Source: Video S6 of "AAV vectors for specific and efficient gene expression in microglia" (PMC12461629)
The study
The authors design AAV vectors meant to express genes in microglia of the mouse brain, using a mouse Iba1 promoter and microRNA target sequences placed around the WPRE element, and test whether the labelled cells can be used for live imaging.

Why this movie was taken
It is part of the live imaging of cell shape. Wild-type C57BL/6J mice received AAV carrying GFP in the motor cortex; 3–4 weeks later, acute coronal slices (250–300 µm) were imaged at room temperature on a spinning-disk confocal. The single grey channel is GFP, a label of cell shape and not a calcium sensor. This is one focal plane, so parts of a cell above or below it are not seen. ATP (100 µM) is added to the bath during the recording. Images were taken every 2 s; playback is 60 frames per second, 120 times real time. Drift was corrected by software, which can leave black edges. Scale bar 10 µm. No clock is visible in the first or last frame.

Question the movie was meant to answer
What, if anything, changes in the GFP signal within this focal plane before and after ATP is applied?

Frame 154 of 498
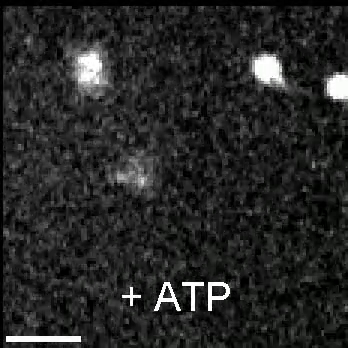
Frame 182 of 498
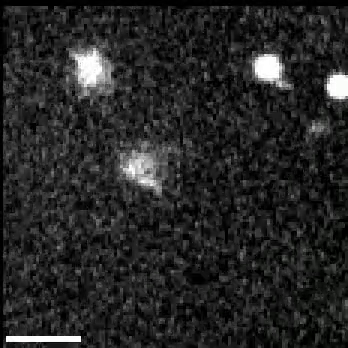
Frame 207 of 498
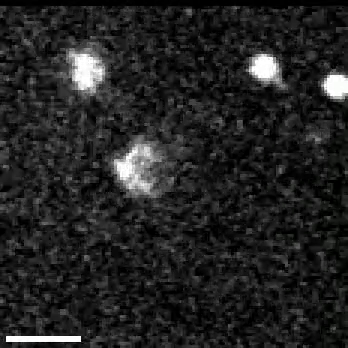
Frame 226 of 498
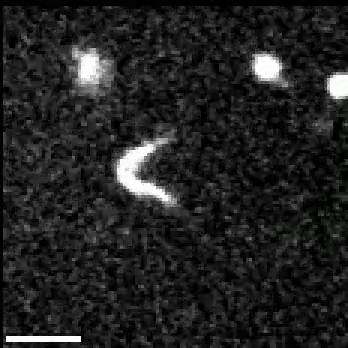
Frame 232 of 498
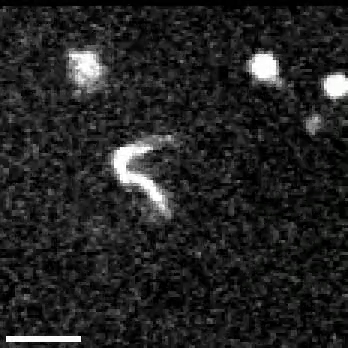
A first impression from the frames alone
A microglial part enters after ATP and behaves like a flexible sheet: diffuse patch, cup, V, branches, compact body, then gone, nearly on one spot. Seen: the site is empty through frame 128, faint at 143, a patch at 154-171, cup-like at 199-207, a sharp V at 214-232, branched at 242-259, a compact near-saturated body at 281-300, thin at 313-327 and almost gone at 341. The centre hardly travels. Established: ATP acting on P2Y12 drives microglial process extension and ruffling. Inference: this looks more like a large lamella or cup folding through the focal plane than directed growth of a thin process, which is the usual description of ATP responses in tissue. No control in this movie ties it to ATP.

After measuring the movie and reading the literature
A folding microglial tip visits after ATP
In one recording, about 100 seconds after ATP is marked, what is probably the broad tip of a microglial process enters the imaged layer, changes from patch to V to branches to blob over about six minutes and leaves; the paper reports its arrival, and similar shape changes occur without ATP.

What could not be tested comes first. There is no depth data for this cell and no vehicle or receptor-blocked recording, so neither a true sheet nor ATP as cause is shown. This is one event in one movie.

The observation itself is sound. The tissue below the diffuse profile holds no resolved GFP until frame 142, about 102 s after the ATP label appears. A patch grows to about 48 um2, sharpens into a V, spreads into separate branches, rounds into a saturated body of about 40 um2 and fades, with a weak residue after frame 341. The main mass stays within about 5 um, but at frames 242-259 branches lie several micrometres away. Static objects show small axial shifts, including one near ATP onset. Yet the focus proxy is alike when the site is full (0.94) and nearly empty (0.96), and does not follow the signal (r = 0.09).

What is it? The patch is up to 5.7 um wide, too broad for one thin branch, but the V is about 2 um wide, which does not settle sheet against tube. My texture test failed its control. Full-depth projections of other ATP-treated cells help: a stalked tip in mmc8 passes through blob, ring, fold, ring and star, and curved blades come and go in mmc9. A broad process tip moving through the plane is the best identity, about 75%; with ATP as the prompt, about 60%.

Evidence against ATP specificity is direct. In 2 of 2 single-plane movies without ATP, tips reshape in the same way, and a small spot in this movie varies before ATP. What favours ATP is timing and a reversible rise in 2 of 2 ATP projections measured: pieces in mmc9 from 1.4 to 8.2 and back to about 2, area in mmc8 from about 540 to 718 and back. The mmc8 piece count was too noisy to help.

The source paper reports the event. Video S6's caption says extended processes reached the focal plane after a slight delay, and Figure S5B shows its main stages. It does not name a lamella or fold in the passages read. The nearest outside result opened is reversible process growth under bath ATP in retina; bulbous tips after ATP are reviewed. What remains new is the measured shape sequence of one event. Fast volumes with vehicle and P2Y12-blocked arms would show whether such tips are sheets and whether ATP brings them.

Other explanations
Rivals 1, 4 and 5 compete on identity; 2 and 3 compete on cause.
1. Thin cylindrical branches crossing the plane at changing angles, as the full account: about 15%. FOR: branches 0.9-1.5 um wide at 248-251; V only about 2 um wide. AGAINST: 5-6 um filled patch before and compact body after.
2. Spontaneous visit coinciding with ATP: about 20%. FOR: 2 of 2 basal single-plane movies show such reshaping; mmc4's isolated blob goes square, C, V, triangle, streak (9.5-23 um2); mmc3 similar by eye; the right-hand spot in S6 varies before ATP. AGAINST: site empty for about 280 s, onset after ATP, total area up to about four times mmc4's blob, bursts in mmc8 and mmc9.
3. Axial drift at solution change: under 5%. FOR: bead and diffuse profile change in opposite directions near ATP onset and later. AGAINST: equal proxy with object present and absent; correlation 0.09.
4. A cell body moving through: about 3%. FOR: compact bright body at 281-300. AGAINST: thin branches before and after; z-projected bodies described as relatively static.
5. Phagocytic cup on an unseen target: about 5%. FOR: cup shape. AGAINST: no target label; it opens and reshapes; rings come and go in mmc8.
6. Display or splicing artefact: under 1%.

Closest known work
Nearest: PMC12461629 (source, passages opened): the same event, named process extension. Left as new: only measured size, timing and shape sequence of one event.
Nearest outside: PMC3026789 (passages opened): bath ATP, 1 mM, rapidly increases process size, complexity and velocity in retinal microglia without overt migration, with washout shown; it cites ATP-induced ruffling in earlier work. Differs: retina, higher dose, arbor measures, not tip shape.
PMC7982483 (review, passages opened): bulbous tip-like endings after ATP (Dissing-Olesen et al.); tip Rac activity needed for bulbous tips in zebrafish; cups at process tips and lamellipodia in retina. Secondary account; primary papers not opened.
PMC13296839 (passages opened): local ATP in slices, process extension within minutes with retraction of distal processes. Differs: pipette gradient.
PMC5783715 and PMC4634193: opened by search words; no matching description found.

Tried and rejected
Drift as cause: rejected. Duplicates or splices: none. Texture persistence as an in-focus test: failed its control, since the static diffuse profile scores higher. V width as an edge-on test: inconclusive, about 2 um. Piece count in mmc8: too noisy (11-23); area used instead, and it ends below its start, so fading or bleaching also contributes. Shape metrics for mmc3 were cut off in the output, so it is judged by eye only. No blinded shape scoring was done. Searches gave nothing closer on sheet-like tips; they cover titles and abstracts only, so this is weak evidence.

